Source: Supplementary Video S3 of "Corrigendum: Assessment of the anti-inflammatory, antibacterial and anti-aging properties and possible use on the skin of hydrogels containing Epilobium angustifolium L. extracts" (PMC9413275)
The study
The authors make hydrogels containing dry ethanol, isopropanol or water extracts of the plant Epilobium angustifolium and test them for possible use on skin, including skin penetration and wound healing.

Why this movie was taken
It is one of four videos, a control (CTRL) and one per hydrogel. By file number this one is HEa-EtOH, the hydrogel with ethanolic extract; no label in the frames confirms this. It appears to be a scratch-type wound assay: a layer of spindle-shaped cultured cells with a vertical cell-free gap at the start. The available text does not name the cell type or the dose. Single panel, greyscale transmitted light, no fluorescent marker. The printed clock runs from 16:29:34 on 24 February 2022 to 04:59:32 the next day, 12.5 h; about 50 distinct frames suggest roughly 15 min between images. Scale bar 500 µm.

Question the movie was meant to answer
How do the cells at the edges and the cell-free gap behave over time with this hydrogel treatment?

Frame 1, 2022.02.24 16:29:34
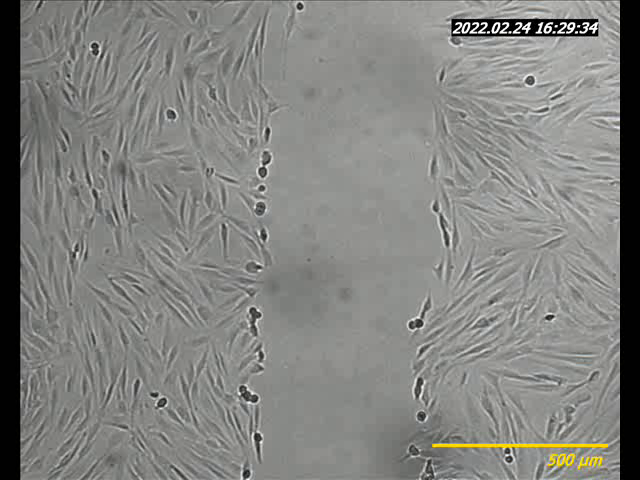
These spindle-shaped cells, probably fibroblasts given their form and the skin-focused study, make up a confluent layer whose neighbours align in local swirls and fans, as elongated cells do when crowding makes them pack side by side. Each cell grips the substrate through integrin adhesions and pulls on it with actomyosin. In other fibroblast cultures, losing neighbours on one side frees a cell from contact inhibition; Rac-driven actin assembly, without which fibroblasts form no lamellipodia (PMC3817791), then pushes a lamellipodium into the open space, and cells crawl in more individually than an epithelial sheet would. The experiment asks how quickly and in what manner these cells refill a gap under the hydrogel, probably the ethanolic extract. Division could add cells, but over 12.5 h migration should dominate. This movie alone cannot separate a drug effect from normal healing, which needs the control.

At this moment the gap is fresh: a nearly cell-free strip about 430–490 µm wide separates two straight margins. Most edge cells have not yet polarised into it; many lie along the margin, and several are rounded and dark, either injured or simply retracted. A scratch would tear cells, whereas lifting a culture insert frees them with little injury; inserts leave the straightest margins and gaps near 450 µm (PMC6718675), so this gap may be of that kind. Scattered round cells within the layer could be mitotic, dying or loosely attached.

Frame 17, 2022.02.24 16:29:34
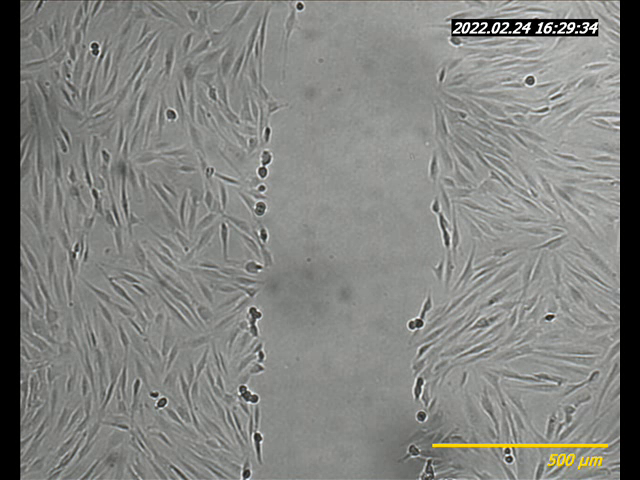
The cells have done nothing measurable here, because no biological time has passed: the clock still reads 16:29:34, and every margin cell, rounded cell and thin process keeps its place and shape. This is the same starting image held on screen, so the stillness says nothing about a lag before migration or about any effect of the hydrogel. In other fibroblast cultures, protrusions typically extend and retract within minutes, so even one real imaging interval, usually 30 min in this movie, would probably show some movement at the edges.

The held image remains the baseline for judging later movement. Whether the rounded margin cells respread, detach or die, and whether the cells lying along the edge turn to face the open space, can only be read once the clock advances.

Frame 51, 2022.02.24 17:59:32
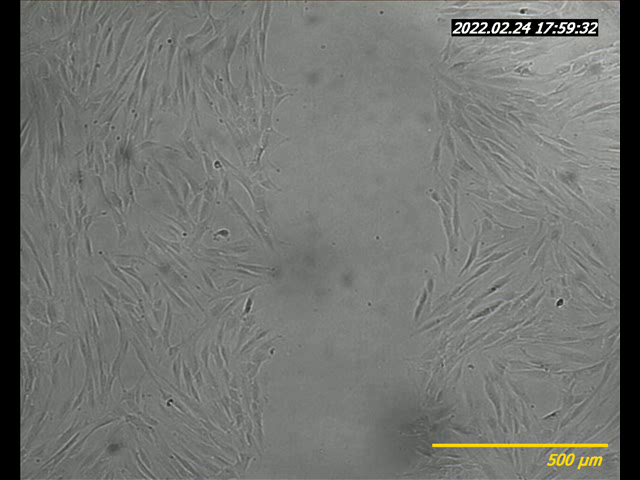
The margin cells have recovered from the opening of the gap and begun to polarise into it, but they have hardly closed it. Nearly all the dark rounded cells along both edges are gone within the first hour, leaving flattened, spread cells there. Some probably rebuilt integrin adhesions and respread, while others may have detached and floated off; sampling an hour apart cannot tell which.

On one margin, cells now extend short pointed processes with thin, curved webs between them, consistent with Rac-driven lamellipodia stretched between adhesion points. They reach only a few tens of micrometres inward. The opposite margin has barely advanced, with several cells still lying along it, so most of the gap remains roughly 410–470 µm wide.

The layer is already dividing. Behind the slower margin, the cell that was a sphere at 16:29 became two touching lobes by 17:29 and two low, spreading cells by 17:59, a mitotic sequence. At least one scattered round cell was therefore mitotic, not dying. The layer's swirls persist behind the edges. Cells also look paler, partly from illumination or focus, so flattening cannot be judged from contrast alone.

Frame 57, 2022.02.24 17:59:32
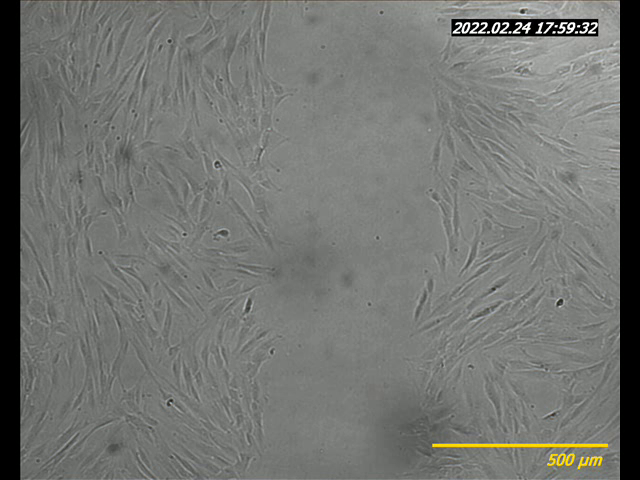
The cells show no new behaviour here because this is the 17:59:32 image held on screen. The webbed processes on one margin, the cells lying along the other and the few dark rounded cells within the layer all keep their shape and place. The stillness therefore does not mean that protrusions have stalled or that the hydrogel has stopped migration.

The cells' progress still stands at 90 minutes after the first image. The roughly 20 µm of narrowing I gave earlier is about as large as the uncertainty in tracing such ragged edges, so net closure is not yet established; the firmer evidence is the change in edge-cell shape. In other fibroblast cultures, cells often need an hour or more after wounding to reorganise adhesions and polarise before the margin advances steadily, and these cells are probably in that phase.

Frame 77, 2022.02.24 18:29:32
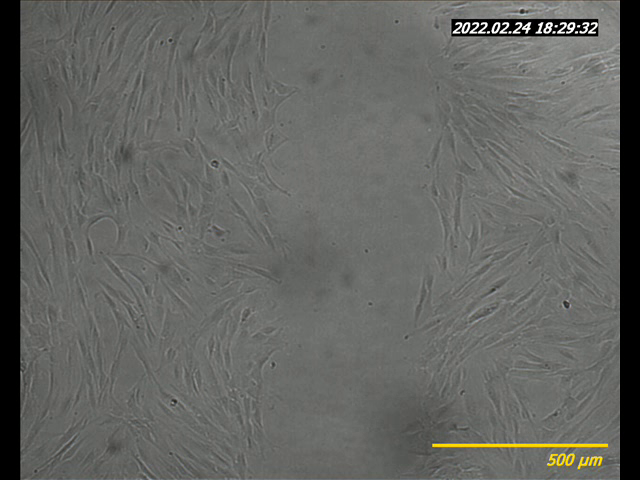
The leading cells on one margin are now pushing outward, but mainly with their tips. Several pointed processes have lengthened by roughly 15–35 µm in 30 minutes, and the thin webs between them have become deeper concave arcs. That shape suggests membrane held under actomyosin tension between adhesions at the tips. Cell bodies have moved much less, so most of the gap is still a little over 400 µm wide. The opposite margin remains slower: its cells still lie mostly along the edge, with only small changes at their ends.

One edge cell there has lost its rounded, dark end, and two dark cells behind the more active margin now look flatter and paler. Other round cells stay dark, so dimmer illumination alone is an unlikely cause; this supports respreading for at least some cells.

Deeper in the layer, a cell has arched around a clear patch about 90 µm across. The patch itself is not new: the same spot was already sparse in the earlier images, and the arch began to show at 17:59. The cell has probably stretched its concave edge between two adhesion sites, the same geometry as the webs at the wound margin, rather than the layer having torn open.

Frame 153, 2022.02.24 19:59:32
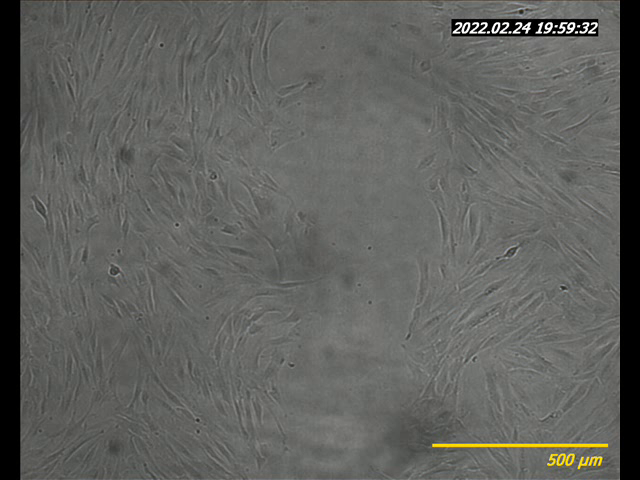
The cells have moved from probing with their tips to migrating as whole bodies, and closure is now real. On the faster margin, bodies as well as processes extend into the gap, and the furthest tip lies roughly 140 µm beyond that edge's earlier position. Near the top, a leading cell lies across the margin, pointing inward and partly clear of its neighbours, as expected of fibroblasts crawling individually. The opposite margin has begun to contribute a few protruding cells, though many still lie along it. The gap is now about 230–240 µm wide level with the longest process, about 300 µm lower down, and still mostly 350–450 µm in the upper part. Actin-driven protrusion, new adhesions and rear contraction probably power this advance.

The arched cell in the interior let go of one side by 19:29, but the clear patch it framed is still there, so neighbours have not yet refilled it. In the last 30 minutes, three interior cells have become compact and bright-edged, at least one still tethered by thin processes. They may be rounding for mitosis, which dissolves focal adhesions in other cells (PMC9106588), or retracting and detaching. Mitosis is plausible, since a cell near the faster margin was two-lobed at 19:29 and has already respread.

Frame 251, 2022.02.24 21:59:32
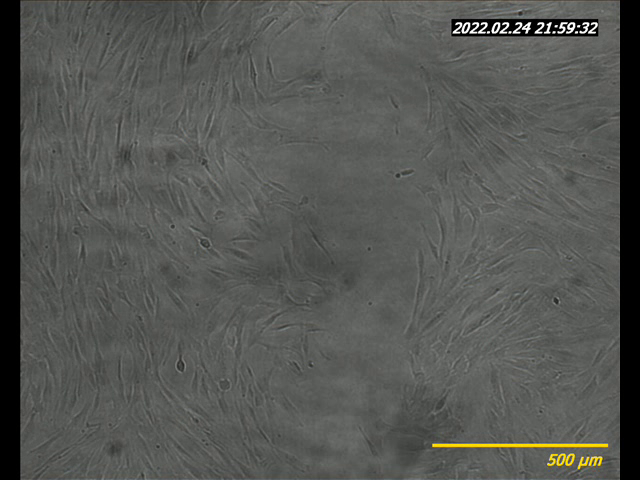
The cells are now widening their advance and, at the same time, dividing. On the faster margin, the stretches that lagged have caught up: tips near the top and below the middle moved roughly 50–90 µm inward over two hours, while the furthest tip barely gained. The gap is therefore more even, about 230–280 µm across much of its length and over 300 µm where the slower margin curves back. Cells of the slower margin mostly still lie along it, one long cell keeping almost the same place, though a few single cells now sit in the gap near its top.

A slower-margin cell became two touching spheres by 20:29, which spread into small triangular cells by 20:59; this fits mitosis with daughters rebuilding their adhesions. One probable daughter has since left the edge and lies, compact and with a dark bead at its tip, well inside the gap. A similar pair appeared on the faster margin at 21:29. Two of the three compact interior cells had become two-part or paired by 20:29 and then respread, so mitosis is likely for them; the third simply flattened. Others have since rounded. Division adds cells, and here probably releases cells into the gap from a margin that was otherwise static, but crawling still drives most closure.

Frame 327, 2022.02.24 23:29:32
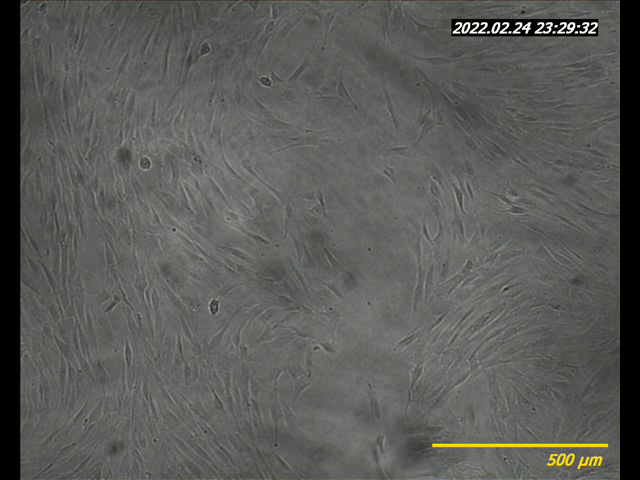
The cells are now filling the gap more by scattering individual cells into it than by advancing the margins. Mid-gap, facing tips remain about 200–240 µm apart, little changed in 90 minutes, while near the top several spindle cells from both sides lie in the open space, leaving clear stretches of only about 100–150 µm. This loose infill fits fibroblast-like cells, which usually crawl without tight junctions holding a sheet together. Part of the slower margin is joining in: a lower cell there now points obliquely inward, though the long cell above it still lies along the edge. Two small spread cells in the upper gap are probably the daughters of the 20:29 division on that margin; followed from image to image, they lie roughly 75–110 µm inward of where the spheres sat.

Division continues alongside. Within the layer behind the faster margin, one cell rounded by 22:29, became two-lobed by 22:59 and now appears as two elongated, parallel cells, strong evidence for mitosis and quick respreading. Several newly rounded cells, one at the very edge of the faster margin, suggest that proliferation is ongoing, but without the control neither it nor migration can be credited to the hydrogel.

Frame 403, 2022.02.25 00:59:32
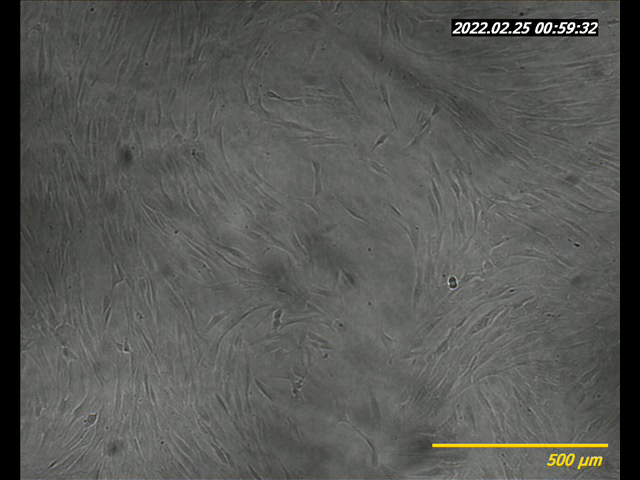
The cells are now bridging the gap one by one, and a burst of division accompanies the infill. Spindle cells lie across the former middle near the top and just below it, leaving clear stretches of roughly 50–90 µm, and from 00:29 two separate spindles also lie in the open space around mid-height. Only below them are facing cells still nearly 200 µm apart, where the long slower-margin cell lies along its edge. Fibroblasts characteristically stop or turn when they collide (PMC4761371); that would give patchy infill like this rather than a single closing front.

At the top of the faster margin, the cell rounded at 23:29 had become two separate compact cells by 23:59, which spread by 00:29, one of them directed into the gap. Near the top of the slower margin, a two-lobed cell at 23:59 had spread and elongated by 00:29. Paired cells deep in the faster side's layer also respread within 30 minutes, and a cell behind the slower margin, still flat at 00:29, is now two-lobed. These sequences fit mitotic rounding followed by rapid re-adhesion. Divisions near the edges may supply more infilling cells than I first assumed, although crawling must still carry cells into the gap.

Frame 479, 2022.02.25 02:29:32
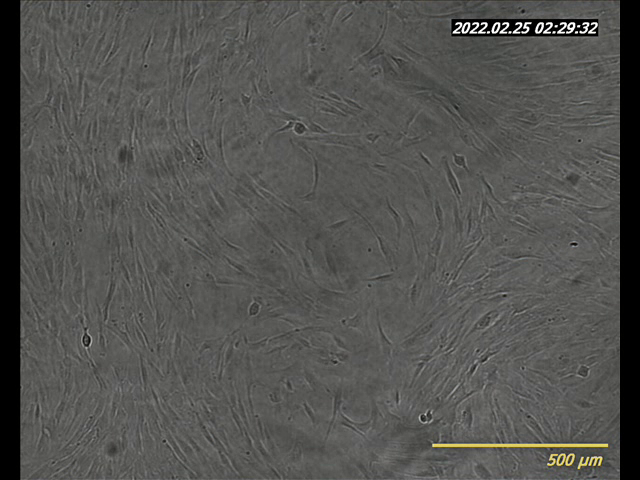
The cells are now settling into the last large opening, the middle of the gap, and dividing there as well as in the surrounding layer. More spindle cells have joined the two already at mid-height; by 01:59 several lay across the middle, and they remain, breaking what was a nearly 200 µm clear span into patches mostly about 100–150 µm wide. Slower-margin cells contribute, with several elongated cells now on the gap side of that edge. More even illumination may reveal thin cells that shadows hid earlier, so I would not calculate a closure rate from this.

Division now occurs inside the wound itself. In the upper gap one cell was a bright-edged sphere at 01:29, two-part at 01:59, and gave way to slender cells by 02:29, so some infill is produced locally rather than crawling in from the edges. The two-lobed cell behind the slower margin narrowed into two parts by 01:29 and then spread. In the faster side's layer, one cell was round at 01:29, narrow at 01:59, and no longer compact by 02:29, consistent with daughters respreading. Another cell in the upper gap has newly rounded, probably for mitosis.

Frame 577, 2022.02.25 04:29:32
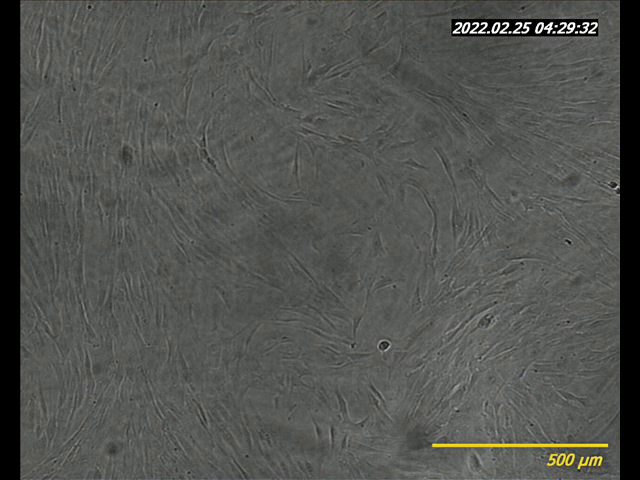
The cells gain little further ground in these two hours; the clearest activity is division, while cells already in the gap rearrange. Three compact pairs appeared together at 02:59 on the slower side, one from a cell already compact at 02:29, and all had lost that form by 03:29. Along the margin, one pair gave way to a slender cell or cells lying parallel to the edge. Another cell there was oval at 03:29, two-lobed at 03:59 and spread by 04:29, a mitotic sequence. These daughters probably realign with their neighbours, thickening the edge more than advancing it.

In the faster side's layer, a granular cell tightened into two bright-edged touching spheres at 03:29 and two elongated cells by 03:59, so it divided; a chain of beads beside it is separate, probably debris or shed blebs. The cell rounded in the upper gap at 02:29 became two adjoining compact bodies by 02:59, favouring division there too, though one stayed compact at 03:29.

In the middle, clear patches still measure about 100–150 µm, and low contrast may hide thin cells. Faster-margin spindles below run in converging streams, probably guided by contact with neighbours. In the lower gap, a cell that was spread and tapered at 03:59 is now a bright-edged sphere and may be entering mitosis.

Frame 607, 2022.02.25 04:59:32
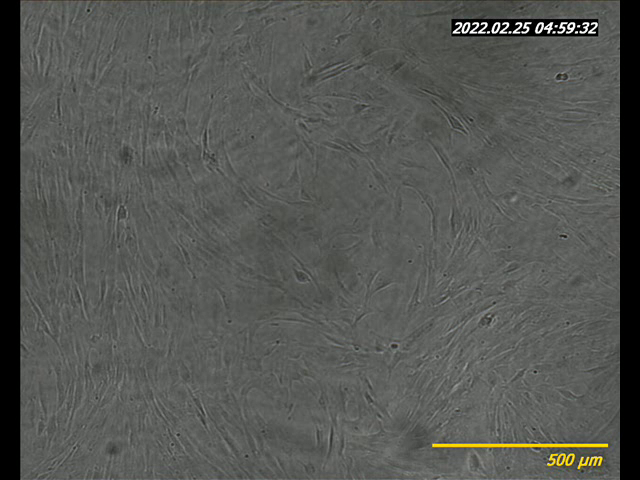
The cells end the sequence having loosely colonised the gap without restoring an aligned, confluent layer. Over these last 30 minutes they mainly change shape. On the faster side of the middle, one slender cell's body has thickened into a compact diamond with its tails still attached, either pulling in its rear as it crawls or starting to round. Clear patches in the middle remain roughly 100 µm or more wide, though fainter contrast may hide thin cells.

Division probably continues in the slower side's layer, where a new compact two-lobed pair resembles late mitosis, while the pair at the field edge is no longer visible and has either respread or left view. In the lower gap, the round cell has given way to a smaller dark oval about 30 µm away, with a second low, bright-edged body roughly 50 µm from it. These could be daughters caught after separation, or a shrinking or detaching cell beside a neighbour; the two-cell stage itself was not imaged. Where the granular cell divided in the faster side's layer, a slender cell now lies beside the remaining granules, as expected if the granules are debris. Partial closure by crawling plus division is established here; a hydrogel effect is not.

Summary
These spindle-shaped, probably fibroblast, cells refill a gap by crawling largely as individuals, with division adding cells. Losing neighbours on one side probably triggers Rac-driven protrusion, while actomyosin pulls bodies forward over new adhesions. At 16:29 a nearly cell-free gap of about 430–490 µm lay between straight margins carrying many rounded cells. By 17:59 most rounded forms had gone, some cells probably respreading, and one margin had grown short webbed processes. Its tips lengthened by 18:29, and whole bodies had followed by 19:59, narrowing the gap to about 230–240 µm at its tightest, while many cells of the opposite margin still lay along their edge. Throughout, from the first hour on, cells rounded, became two-lobed and respread, often within 30 minutes, consistent with mitosis. Between 21:59 and 00:59 single cells scattered into the upper gap, two spindles lay at mid-height from 00:29, and several crossed the middle by 01:59. At 04:59 the gap was loosely colonised, with clear patches of roughly 100 µm or more and no restored aligned layer.

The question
The movie answers the question partly. The edge cells recover, polarise and migrate unevenly, and the gap changes from an open strip (16:29) through a narrower, ragged one (21:59) to a patchwork bridged by spindle cells (00:59, 04:59). Cells can therefore migrate and divide under this treatment over 12.5 h, and closure is substantial but incomplete. Fading contrast may hide thin cells, so late gap widths and a closure rate are unreliable. Whether the hydrogel speeds, slows or leaves healing unchanged is not answered. The study's other three movies, one of which should be the control, show the same broad course: rounded edge cells flatten, margins advance unevenly, and single cells bridge the gap. They carry no treatment label, were recorded on three other days and start from gaps of different width, so a fair comparison needs same-day controls and replicates.

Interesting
The two margins behaved differently in the same medium: one sent cells inward by 19:59 while a long cell opposite still lay along its edge at 00:59. Local alignment, density or edge damage might set readiness to migrate. In the other movies too, stretches where cells lie along the edge look slower than stretches where cells point into the gap, which favours alignment over a drug effect, but this is by eye. I am confident of the difference, not the cause. Mapping initial orientation and density against advance across many wounds, or patterning alignment, would test this.

Division may help a static margin contribute. A slower-margin cell divided at 20:29, and its probable daughters, followed from image to image, were roughly 75–110 µm inside the gap by 23:29; another cell divided within the upper gap between 01:29 and 02:29. Rounding dissolves old adhesions, so a daughter might respread facing open space rather than along the edge. Mitosis is well supported for many cells, but enrichment near the wound is unproven, and 30-minute sampling leaves some identities uncertain. Nuclear labelling with faster imaging, plus mitomycin C, would show how much division aids closure.

A clear patch inside the layer, present from the start, was framed at 18:29 by a cell arched across about 90 µm; the arch broke by 19:29, but the patch stayed open until at least 20:59. An interior space thus stayed open for hours while the wound edge advanced. Cells there may be held by neighbours on all sides, or lack the polarity that edge cells gain; with one patch this is speculative. Tracking cells around many such patches, with traction-force imaging, could test it.

